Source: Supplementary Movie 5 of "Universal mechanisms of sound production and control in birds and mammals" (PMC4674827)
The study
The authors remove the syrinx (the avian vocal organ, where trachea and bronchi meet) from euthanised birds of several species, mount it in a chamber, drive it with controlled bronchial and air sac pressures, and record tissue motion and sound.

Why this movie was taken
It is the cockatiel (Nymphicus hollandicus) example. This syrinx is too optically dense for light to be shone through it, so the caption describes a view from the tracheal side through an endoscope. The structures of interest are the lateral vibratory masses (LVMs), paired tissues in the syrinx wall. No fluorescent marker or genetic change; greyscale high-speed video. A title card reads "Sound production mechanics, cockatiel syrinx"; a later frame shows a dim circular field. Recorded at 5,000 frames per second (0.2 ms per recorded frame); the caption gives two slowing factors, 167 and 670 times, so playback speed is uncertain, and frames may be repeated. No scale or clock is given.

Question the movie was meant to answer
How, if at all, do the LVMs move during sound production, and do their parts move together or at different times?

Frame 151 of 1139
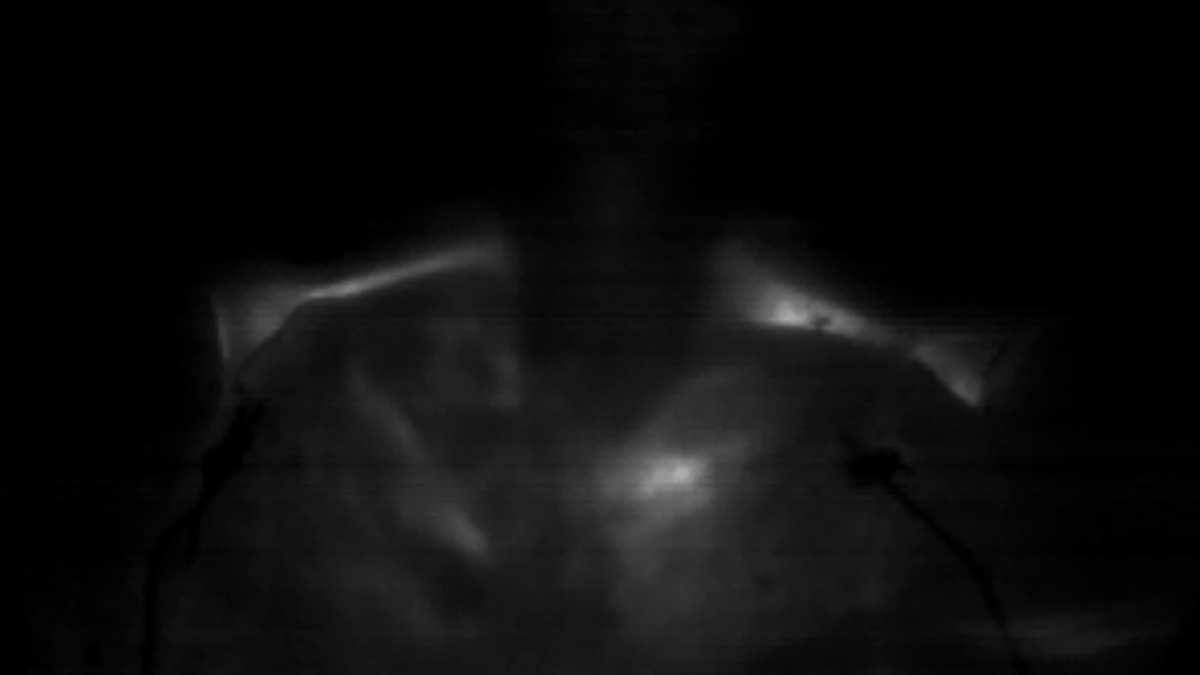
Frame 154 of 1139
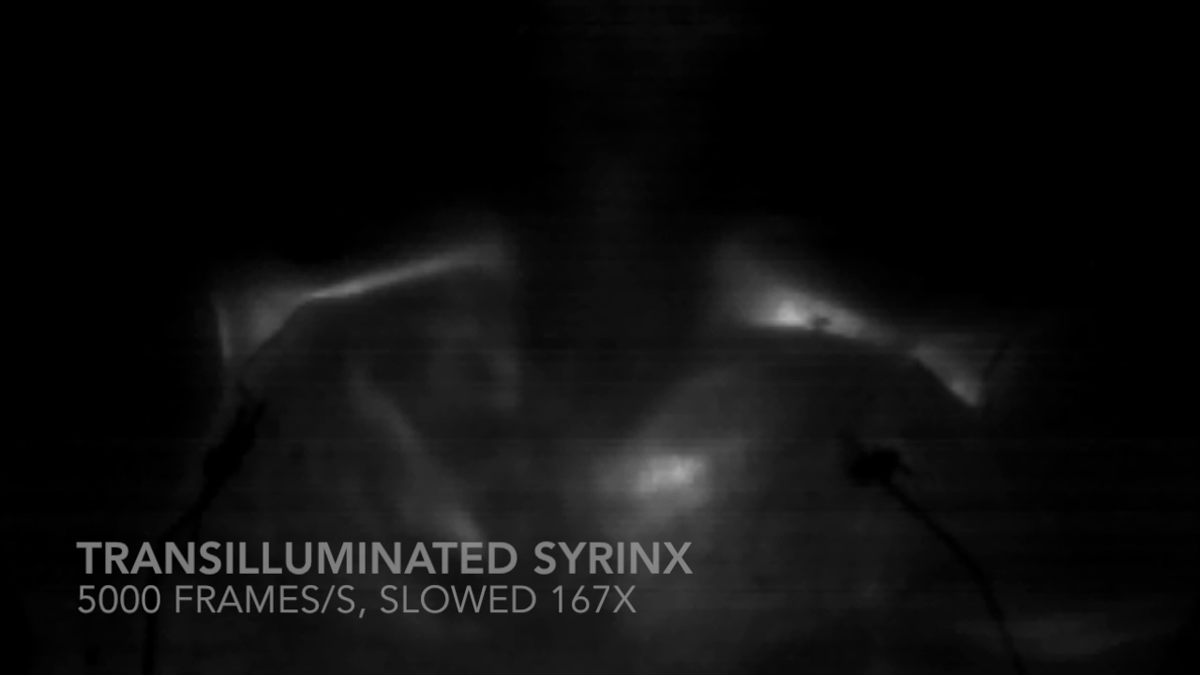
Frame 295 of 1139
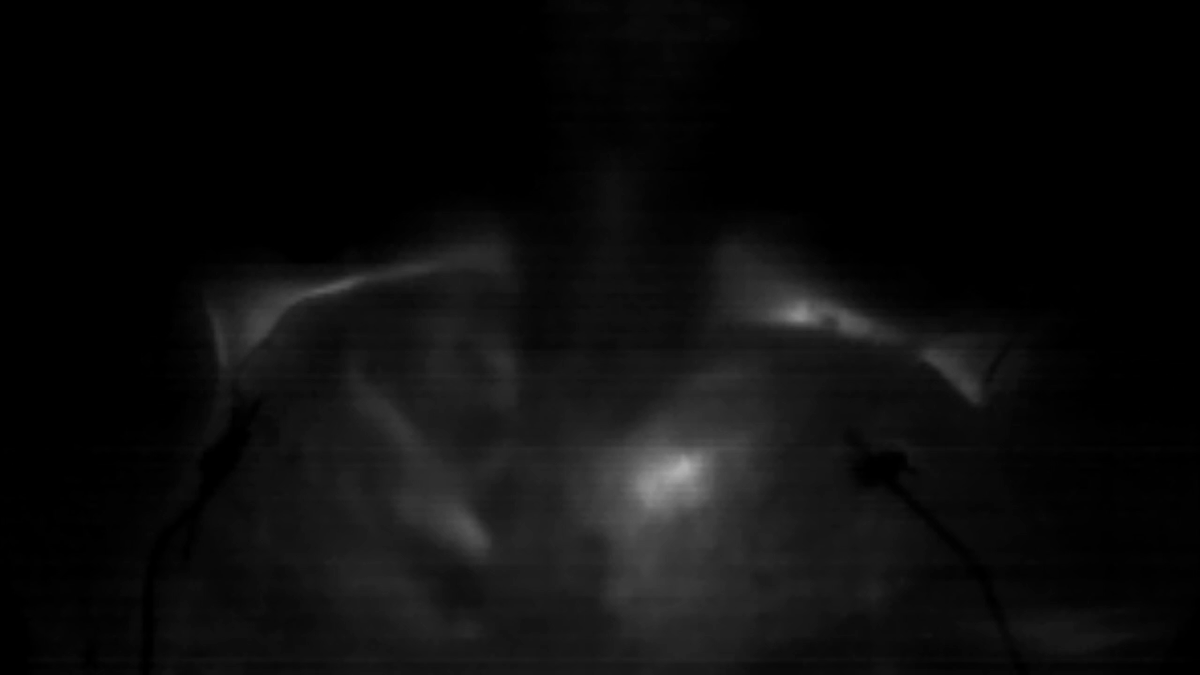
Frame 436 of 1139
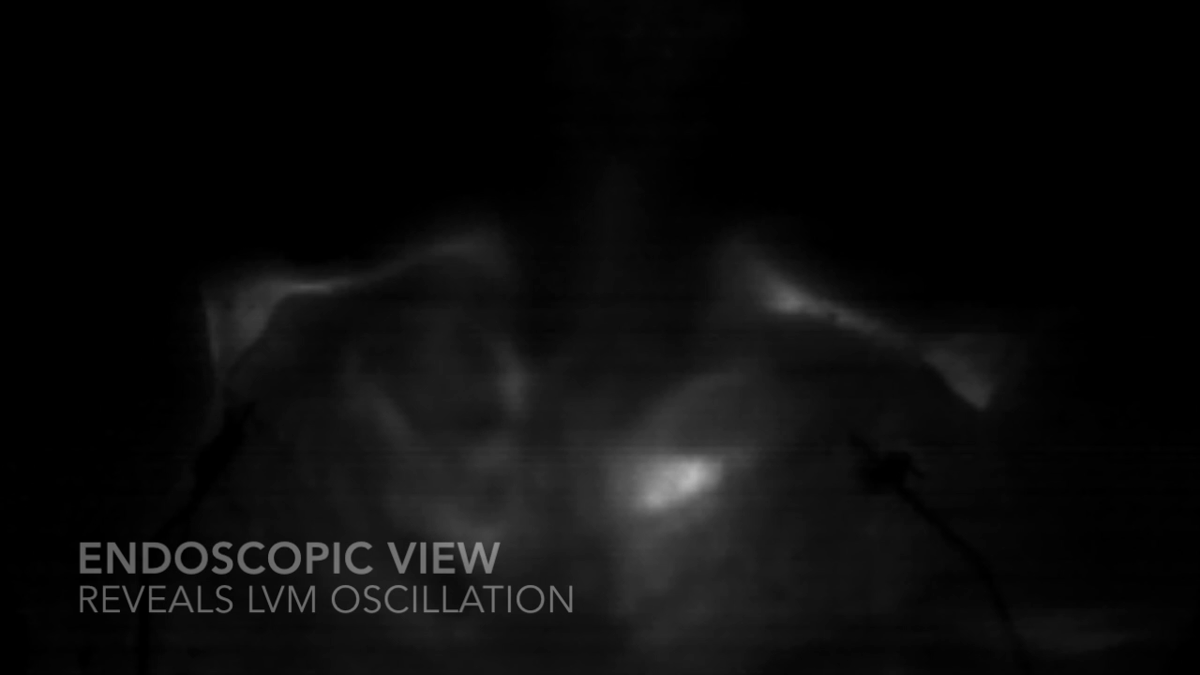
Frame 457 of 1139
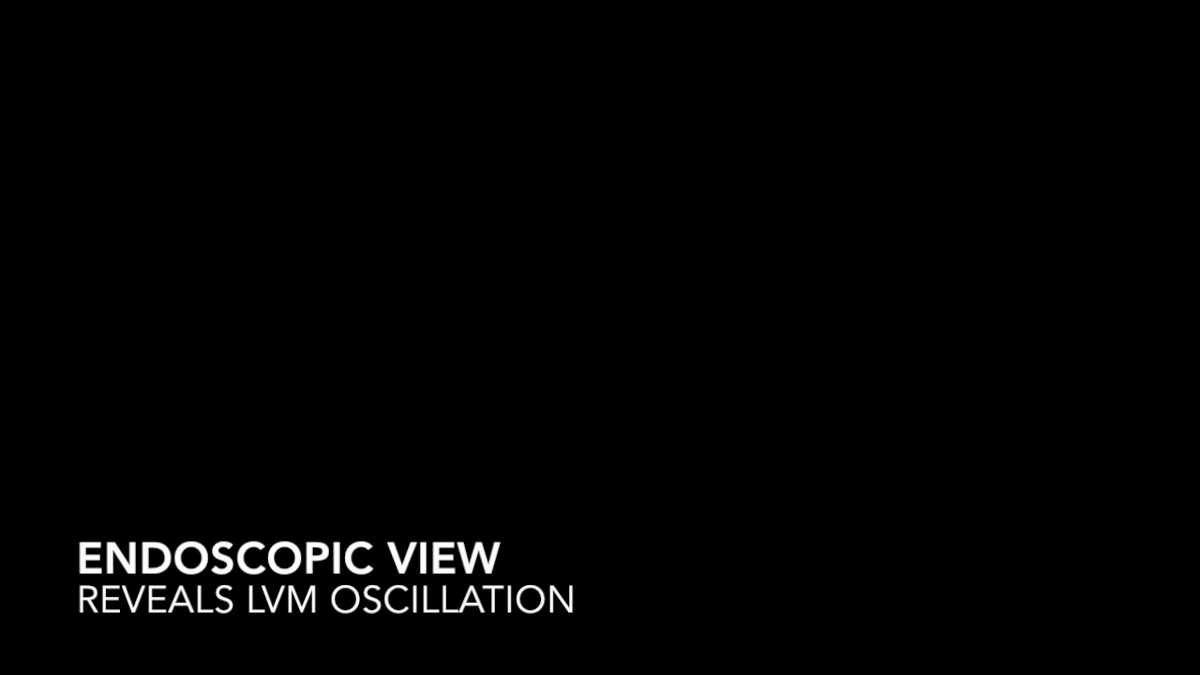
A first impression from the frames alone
The alternation appears as the rhythm leaves an exact quarter of the camera rate, so stroboscopic sampling may mimic period doubling. Frames: cycles look alike near 1.25 kHz, which is four recorded frames per cycle, and stop matching as the rate falls to about 1.08-1.11 kHz, about 4.5-4.6 frames per cycle. Arithmetic: at 4 samples per cycle every cycle is caught at the same phases. At 4.5, alternate cycles are caught half a frame apart, so even identical cycles repeat only every nine frames, which is close to the full repeat seen. At 1.111 kHz the fourth harmonic (4.444 kHz) folds exactly onto 0.556 kHz, half the fundamental. A sharply kinking membrane is rich in harmonics and a smoother one is not, which could even give the left-right difference. This is a stronger challenge to the earlier period-doubling reading than the notes gave. A smooth sinusoid should vary in sampled peak by only roughly a fifth, so the very deep and shallow alternation still leans toward a real effect.

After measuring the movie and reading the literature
Steady alternating beats in parrot voice-box are real
In one clip of a cockatiel voice box driven by air pressure, neighbouring vibration cycles of the wall come to differ steadily from each other, and the camera's sampling rate cannot account for that steady alternation, although the earlier build-up remains ambiguous.

The first reader asked whether unequal cycles of the cockatiel syrinx wall might be a camera trick. The rhythm starts at about a quarter of the 5,000 Hz frame rate, where every cycle is caught at the same phases, and alternation appears as it falls to about four and a half frames per cycle. I confirm that timing in the one clip available. The explanation fails for the steady alternation; for the build-up it stays open.

What could not be tested comes first. Only every second recorded frame was available, so 540 Hz and 1,960 Hz cannot be separated from these data alone. Continuity from 1.25 kHz and four even-numbered stills favour 540 Hz, by eye. There is no sound, no pressure record and no repeat recording of this state.

In the steady part, frames 297-431, the fundamental is 1,080 Hz, 4.62 frames per cycle. Identical cycles would fold to about 675 or 405 Hz. The strong low line is at 540.5 Hz, half the fundamental within about 0.1% in three of three regions. As the fundamental drifts down, the line drifts down with it; a folded fourth harmonic would climb. In 18 of 18 overlapping windows from frame 281 on, half the fundamental fits better. Folding onto the fundamental, the reader's proposed test, leaves two curves about ten times further apart than the scatter, in an order that never changes for 27 ms; sampling would have slipped it by more than three turns. A one-cycle description explains 62-76% of the motion, a two-cycle one with the same number of terms 98%.

Before frame 281 the same comparison goes the other way or ties: half the fundamental wins only 1 of 15 windows. The half-rate motion waxes and wanes there, with paired lines either side of half the fundamental. Folded harmonics, slips before locking and a modulated subharmonic all remain possible.

Among other recordings, tinamou and one ostrich window were testable and lack a half-rate line. The endoscope section vibrates at 1,626 Hz, also without one. Pigeon, dove and zebra finch were inconclusive.

The passages and figures I read (Figs 3 and 6, supplement text) do not mention alternation; Fig. 3 shows regular cycles at 1,450 Hz and Fig. 6 a region near 1,100 Hz. Figs 1, 2, 4, 5 and 7 were not opened. The nearest opened case is subharmonic vibration in ex vivo rabbit larynges. What is left as new is one instance in a cockatiel syrinx; its cause and its effect on sound are untested.

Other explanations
1. Stroboscopic sampling of identical cycles (the finding). For the steady part ~2%: wrong line frequency, wrong drift direction, no order slip, poor one-cycle fit. For the build-up (~209-280) it is not excluded, perhaps 40% as a contributor: it fits as well as or slightly better than f0/2 in most windows there.
2. Folding caused by the alternate-frame decoding (true comb at ~1,960 Hz): ~6%. For: indistinguishable on odd frames. Against: needs a jump from the continuous 1.25 kHz track and disagrees, by eye, with four even-frame stills.
3. Two unrelated oscillators near 1:2 by chance: ~1% in the steady part; ratio 1.9985-1.9999 and fixed phase in 3 of 3 regions. Two oscillators LOCKED 1:2 is a live mechanism inside the favoured account and cannot be separated from period doubling here.
4. Lamp flicker, banding or editing: <1%. The wall shape itself alternates and the line follows a drifting f0.

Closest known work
Nearest opened: PMC8018220, subharmonic vocal-fold vibration filmed at 8,000 fps in ex vivo rabbit larynges with sound. Same: excised organ, airflow, high-speed film, subharmonic vibration. Different: mammal larynx, synchronised sound, many recordings.
PMC11966158 (opened): oscillator theory of animal voice; period doubling or p:q locking gives a line at f0/2 with large-small cycles. Same signature; no cockatiel and no syrinx film of it in the passages read. It cites Fee et al. 1998 on songbird syrinx dynamics (not opened).
PMC11966157 (opened): review stating that nonlinear phenomena occur in birds; the avian review by Amador, Mindlin and Elemans 2025 was not found in the open set and is unread.
PMC5136634 (opened): frame rate changes laryngeal measures and 4,000 fps can be too low; same caution as the finding, not this case.
Left as new: one filmed instance in a cockatiel syrinx wall. None was found in print, but the search was limited to open papers.

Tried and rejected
Even frames and the main movie file could not be recovered. A first endoscope script ran out of memory and was rerun.
Results that went against or did not help: before frame 281 f0/2 wins only 1 of 15 windows. With f0 left free, the six-harmonic one-cycle fit still reaches 0.74 on the left (at f0 = 1,107 Hz) and 0.76 in the core. Pigeon has a low peak at 0.0205 cycles/frame, 14% of the main line and near but not at its half (0.0223), unresolved; its later window also fits better with half-rate terms (0.85 against 0.77) but cross-validates worse (0.41 against 0.57). Zebra finch 220-330 appeared strongly two-cycle (0.93 against 0.26), but the off-line control was also large (2.3), so f0 picking failed and it is not counted. Dove and the early ostrich and pigeon windows failed likewise. The 15-frame early fit is overfitted and ignored.
Reader's idea that harmonic content gives the left-right difference: not needed in the steady part. Half-rate size is alike on both sides (333, 342); the left has less f0 (185 against 389).

